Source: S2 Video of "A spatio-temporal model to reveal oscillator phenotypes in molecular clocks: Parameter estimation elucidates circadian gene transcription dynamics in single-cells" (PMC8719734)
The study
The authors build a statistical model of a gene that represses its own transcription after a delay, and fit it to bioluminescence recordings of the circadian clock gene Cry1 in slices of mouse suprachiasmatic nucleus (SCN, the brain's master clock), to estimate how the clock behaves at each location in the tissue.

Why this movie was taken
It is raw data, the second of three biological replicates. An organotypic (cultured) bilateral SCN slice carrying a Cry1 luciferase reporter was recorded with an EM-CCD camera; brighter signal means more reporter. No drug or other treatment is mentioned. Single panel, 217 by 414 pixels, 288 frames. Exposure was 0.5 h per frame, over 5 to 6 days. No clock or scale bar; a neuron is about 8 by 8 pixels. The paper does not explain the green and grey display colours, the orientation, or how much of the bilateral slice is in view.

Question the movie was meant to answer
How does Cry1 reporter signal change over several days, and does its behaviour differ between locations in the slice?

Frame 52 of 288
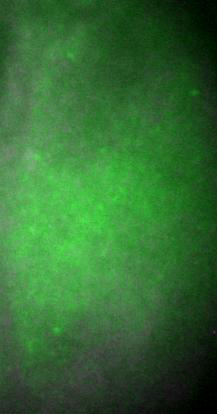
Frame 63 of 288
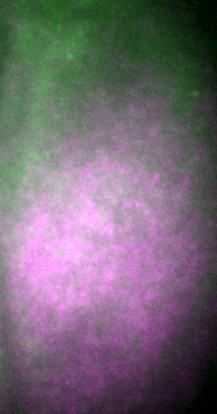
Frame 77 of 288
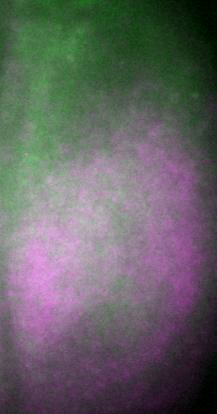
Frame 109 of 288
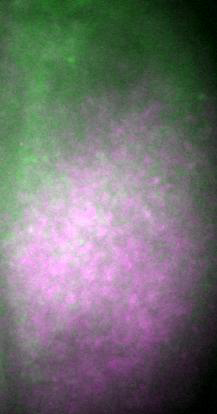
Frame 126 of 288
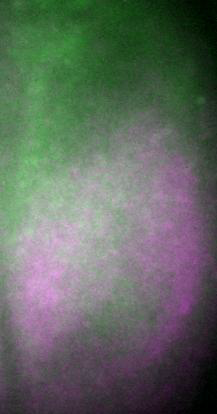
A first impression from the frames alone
An undescribed second rhythm leads Cry1: it starts in sequence but stops almost together. The background mentions only Cry1-luc, yet a second displayed component rises in every Cry1 trough and peaks about 5 to 7 h before Cry1. Its rise runs from the upper brighter flank and centre to the late rim, close to the Cry1 order, while the notes find its fall nearly simultaneous. The active window is therefore shorter in the late rim. A pure phase wave should delay start and stop equally. One inference is that local clocks set the onset while a network-wide signal or shared loss of excitability ends it. In other SCN slices calcium leads Cry1-luc by a similar interval, so a calcium sensor is plausible but unconfirmed.

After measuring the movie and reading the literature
Clock tissue switches on in sequence, off together
In three cultured slices of the brain's master clock, an unlabelled green signal that is probably nerve-cell calcium rises each day in the order of the local clock gene, but its fall hardly follows that order; the effect is clear in one slice, moderate in a second and weak in the third.

What cannot be tested comes first. The green sensor is not identified, there is no blocker or cell-type label, and there are only three slices. The cause of the pattern below is therefore inference.

Neurons of the suprachiasmatic nucleus do not peak together; clock genes sweep across the tissue as a wave. If every output followed the local clock, late regions would both start and stop late. The video is described as Cry1-luciferase only, but it holds two signals. Red and blue are one channel; green has its own texture and peaks 5.5-6.5 h before Cry1. The same laboratory has recorded calcium sensors with Cry1-luc, with the same order and a brief peak over a long trough. Green is very probably neuronal calcium.

Cry1 behaves as a wave: where it rises an hour late it falls an hour late (slope 0.93-1.01). Green rises in that order but its fall hardly follows: rise and fall slopes are 0.98 and 0.00 in the main movie, 0.71 and 0.05 in replicate 1, 0.50 and 0.10 in replicate 3. The rise slope exceeds the fall slope in 14 of 14 cycles. In the main movie onset moves by 2.4 h, offset by 0.1 h, and the active window shrinks from 8.2 to 5.8 h.

The strength differs. Allowing for spatial correlation, the main movie is secure and replicate 1 fairly so, though its bright patches have equal raw spreads. Replicate 3 is marginal, and unresolved in bright patches.

A simulated phase wave with scatter does not give the main result, though it gives some asymmetry in replicate 3. Crosstalk of either sign leaves rise above fall. If the small negative green-red slope is an artefact, late tissue would stop earlier rather than together. 'Shorter window in late tissue' is safer than 'simultaneous stop'.

A shared brake is attractive because astrocyte calcium, glutamate and extracellular GABA are uniform and night-phased. Cell composition is the main rival, since VIP and VPAC2 calcium differ in rise and width.

All six source figures and two supplementary figure pages were opened; none shows the green channel. The nearest paper opened is Brancaccio 2013, which has the dual rhythm and the wave; the onset-offset split is what remains. Enoki 2012 could not be opened. Next: separate raw channels, then map offset under TTX, GABA-A, VIP or astrocytic GABA blockade. A shared brake predicts that offset becomes graded.

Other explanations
1. Cell-type waveform mix (about 40%). VIP calcium is phase-advanced with a sharper rise and broader peak than VPAC2 calcium. Early areas with long windows could hold more of one type. For: predicts regional width differences without a shared signal. Against: fall is flat although late areas lie in different places in the three slices. Not excluded; no cell label.

2. Pure phase wave mis-measured through scatter (about 5%; higher for replicate 3 alone). Simulation and the Cry1 control go against it. In replicate 3 scatter does produce some asymmetry and the real one is unresolved in bright patches.

3. Optical or display crosstalk (about 8%). The off-window slope of green on red is negative (-0.117, -0.057, -0.021), opposite to bleed-through. If it is an artefact and corrected, the main-movie fall slope becomes -0.53: late tissue falls earlier, not together. Rise stays above fall at every crosstalk tested, -0.12 to +0.30 (those intervals ignored spatial correlation and are too narrow).

4. Neuropil or shared diffuse component with its own timing (about 10%). Subtracting a diffuse component leaves rise above fall, but raises the fall slope to 0.37 and fall SD to 0.88 h in replicate 1 at the stronger setting.

5. Lamp or focus change: rejected, corners are flat.

6. Astrocytic sensor (about 5%): those are uniform in phase and nocturnal; green rise is graded and leads Cry1 by about 6 h.

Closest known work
NEAREST: PMC3666084 (Brancaccio 2013), opened by search terms. GCaMP3 with Cry1-luc in SCN slices, calcium peak at CT7, dorsomedial to ventrolateral wave, brief peak and long trough. Same: the dual rhythm, the lead, the wave. What is left as new: splitting calcium into onset and offset per region, where onset tracks local Cry1 and offset does not. Not found in the passages read.

PMC7341843 (Patton 2020), opened: pan-neuronal GCaMP6f with pCry1-Luciferase; VIP calcium earlier, sharper rise, broader peak than VPAC2. Closest on waveform differences; no common offset reported in the passages read.

PMC11731042 (2024), opened: neuronal calcium is a phase wave over about 3 h, astrocyte calcium, glutamate and extracellular GABA are uniform. Neuronal calcium given one phase per cluster.

PMC5562299 (2017), opened: calcium leads PER2 by 4-6 h with fairly uniform lag; waveforms variable.

PMC5290527 (2017), opened: calcium and PER2 phase maps; for its firing and ROI rhythms peak phase is the midpoint of rising and falling limbs, which would average this away.

PMC8687663 (2021), opened: light changes PER2::LUC rising and falling durations; different signal and cause.

PMC3535646 (Enoki 2012) could not be opened, and a 2017 paper on synchronous voltage with asynchronous calcium was searched for and not returned. Both are gaps.

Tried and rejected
Pure phase wave with 0, 40, 70% scatter and delays scaled 1.0 and 1.4: does not reproduce main or replicate 1; gives part of the asymmetry in replicate 3. Crosstalk of either sign: changes how flat the fall is (at -0.1 the rise and fall SDs become equal in main, 0.64/0.65 h, and fall exceeds rise in replicates 1 and 3), but rise slope stays above fall slope. Thresholds and steepest-slope timing: persists. Saturation: first two cycles alone show it. Noise: split-half. Patch size: no change. Bright patches only: holds in main, slope holds but spread does not in replicate 1, unresolved in replicate 3. Green as a copy of luciferase: rejected. One script failed and was rerun.

